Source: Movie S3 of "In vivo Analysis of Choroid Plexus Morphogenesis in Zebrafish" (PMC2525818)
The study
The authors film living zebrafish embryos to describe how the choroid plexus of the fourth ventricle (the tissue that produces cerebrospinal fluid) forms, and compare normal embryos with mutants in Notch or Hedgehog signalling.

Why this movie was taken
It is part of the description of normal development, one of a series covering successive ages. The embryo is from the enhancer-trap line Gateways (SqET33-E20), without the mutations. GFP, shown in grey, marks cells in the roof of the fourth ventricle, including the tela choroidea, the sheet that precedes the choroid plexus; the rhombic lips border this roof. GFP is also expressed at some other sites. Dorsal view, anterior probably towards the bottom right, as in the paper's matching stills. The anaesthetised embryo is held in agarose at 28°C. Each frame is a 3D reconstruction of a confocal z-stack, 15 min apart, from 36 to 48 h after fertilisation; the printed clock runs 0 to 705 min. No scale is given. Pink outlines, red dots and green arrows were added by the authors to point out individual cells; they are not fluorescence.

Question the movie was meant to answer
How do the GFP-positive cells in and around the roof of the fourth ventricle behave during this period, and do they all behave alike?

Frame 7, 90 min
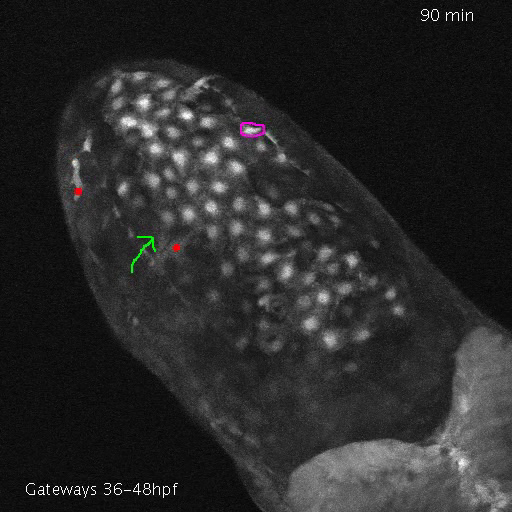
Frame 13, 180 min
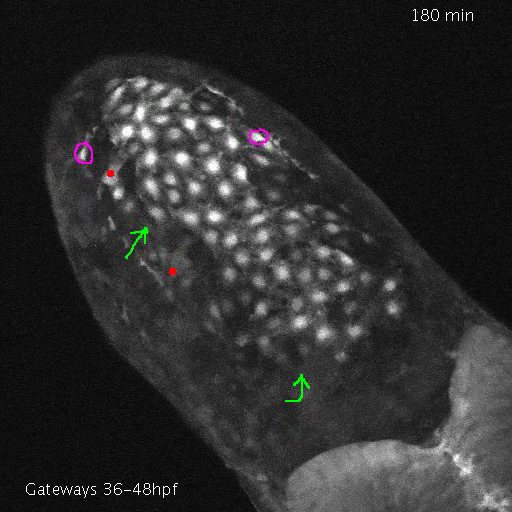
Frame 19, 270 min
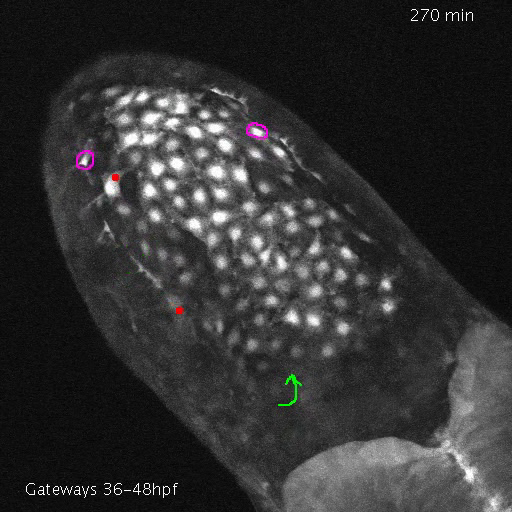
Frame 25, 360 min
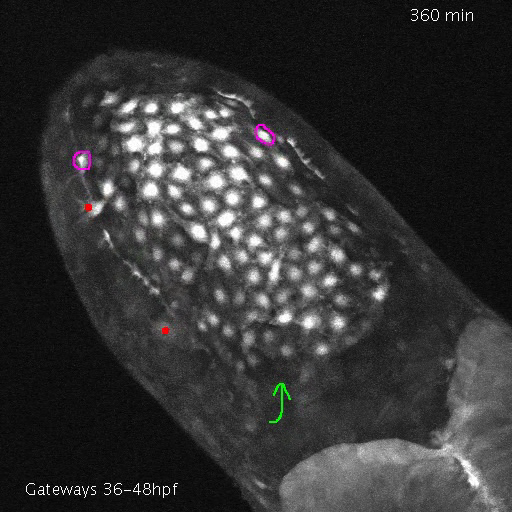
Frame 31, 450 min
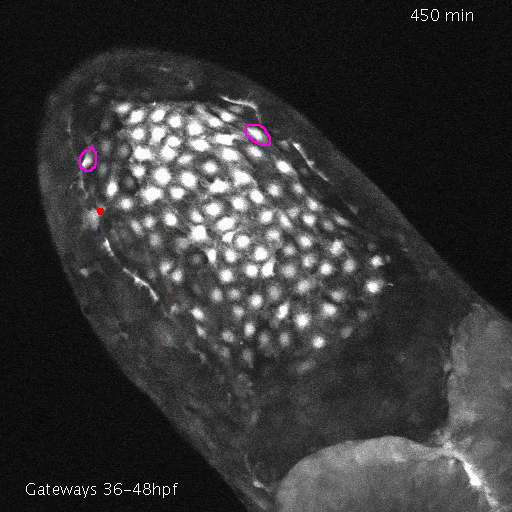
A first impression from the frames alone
A fairly straight bright/dim border separates early and late labelled roof cells with little visible mixing. Seen: dim cells appear outside an edge lined by brighter, often oblique cells, and for several hours bright and dim cells do not obviously interleave before the step in brightness softens. Inference: the waist may be a real boundary between two roof domains or two ages of roof cell, rather than a random gap in labelling. The late cells brighten mostly where they lie. Established: progenitors at the roof edge can contribute roof cells in zebrafish, so the brightness step could record time since entry.

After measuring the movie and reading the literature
Later roof cells light up beside earlier ones
In one zebrafish embryo, nine followed cells beside the early-glowing hindbrain roof became bright roughly four hours after their neighbours without mixing with them, which suggests later switch-on of the label rather than a wall between two cell groups.

The decisive tests, optical sections for depth and lineage marking for origin, cannot be run on this movie. What follows concerns one side of one embryo.

The roof of the fourth ventricle is a thin sheet. At the waist a central block of cells is already bright, with dimmer cells just outside. The edge is real but local: 5 of 17 spots read 68-126 grey, 12 of 17 read 194-251, none between, while the whole sheet shows a broad spread. It is straight for only two or three cells, then curves. Its later softening is largely display saturation; Movie S4, at lower gain, still shows a bright core and dim flanks.

Fixed attenuation by depth fits badly. It should leave relative brightening equal, yet 7 of 8 measurable dim cells outpaced the fastest of 15 bright cells over frames 10-19. The exception, cell 184, lay near a patrolling cell. At matched brightness the absolute rates agree (medians 24.5 and 24.8 grey/h), and the dim curve matches the bright one shifted by 3.9 h. A constant-ratio fit over frames 10-19 was numerically as good, and cells rising toward the lens remain possible. Choosing cells by brightness makes the 9/9 late against 18/18 early count partly circular.

Low mixing is not special to the border: neighbour pairs survived across it (8/10) as among bright (17/22) and dim cells (11/13). The tracking did see a patrolling cell move past. A static sheet would preserve an age pattern without a barrier.

Several results limit the reading. A position-blind check was contaminated by vessel spots and lost tracks, so I do not claim a late ring round the sheet or symmetry. In S2, late spots lie among early ones (uncurated). Two of nine dim cells are the latest although they lie nearest the core, contrary to simple outside-in ageing. The smu movie and fixed smu embryos have narrow sheets, consistent with missing recruitment but not a test of timing.

The source paper already reports early midline cells, lip recruitment through 36-48 h and little movement within the sheet. PMC6395062 shows a midline start and peripheral growth. What remains new is a lag and a local step. I commit to later label onset in a nearly static sheet, about 70%; origin and any lineage boundary are untested.

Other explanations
1. Depth (about 12%). Fixed attenuation is disfavoured by relative rates. Cells that gradually rise or flatten toward the lens would brighten late too and remain untested; Fig. 2 shows a monolayer, but at 72 h.
2. Two lineage domains or a compartment boundary (about 12%, may coexist with later onset). For: local step, stable neighbours, waist; a similar pinched sheet in another 36 h embryo (Fig. S2B) and a gapped one (Fig. 1B). Against: neighbour stability is the same within the bright field, the rim is curved, and S2 shows infill. No lineage label.
3. Display, selection or tracking artefact (about 6%). Saturation explains the softening, and selection exaggerates the 9/9 against 18/18 separation. The midbrain/yolk reference stays at 91-103 from frame 3, so overall gain does not explain the rise.
4. Patrolling-cell haze: 11-19 px from cells 184 and 348 at frames 11-13, at least 34 px from tracked dim cells from frame 19; affects early values only.

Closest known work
Nearest: PMC6395062 (eLife 2019, opened by passages): the zebrafish squamous roof starts at the dorsal midline and grows almost exclusively by addition from peripheral veil cells; division inside is very rare; widening lags at r3 and r5. It predicts old core and young flanks. Different reporters, 18-36 h, no brightness clock. A link between its r3/r5 lag and this waist is untested.
PMC2525818 (source, opened): early midline cells, later lip recruitment, little relative movement.
PMC2528000 (opened by passages): Et-Mn16 cells described as temporally and spatially separate from Gateways cells.
PMC4226144 (opened by passages): another trap line; cells gain GFP as they coalesce.
PMC2853563, PMC3335071: titles and abstract openings only.
Left as new: only a measured lag and local step in one embryo.

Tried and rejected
Whole-sheet linking broke tracks (69 to 684, 86 to 646), so selected cells were retracked. Cell 69 is still lost after about frame 27, its slope (0.4) is invalid, and rim distances after frame 25 failed.
The whole-sheet onset map (121 spots; neighbour correlation 0.35 against shuffle maximum 0.15) and its binned times were not curated. Overlay shows outer bins include vessel spots and lost cells, so I no longer use them as evidence for a ring of late cells. Core exceptions: 2 of 16 core spots came on late (3.5 and 5.0 h; the 5.0 h track was detected in only 4 of 24 frames). The right flank (10 spots, 1.0-11.5 h) is mixed and contaminated: no symmetric border is claimed. S2 and S7 maps are likewise uncurated.

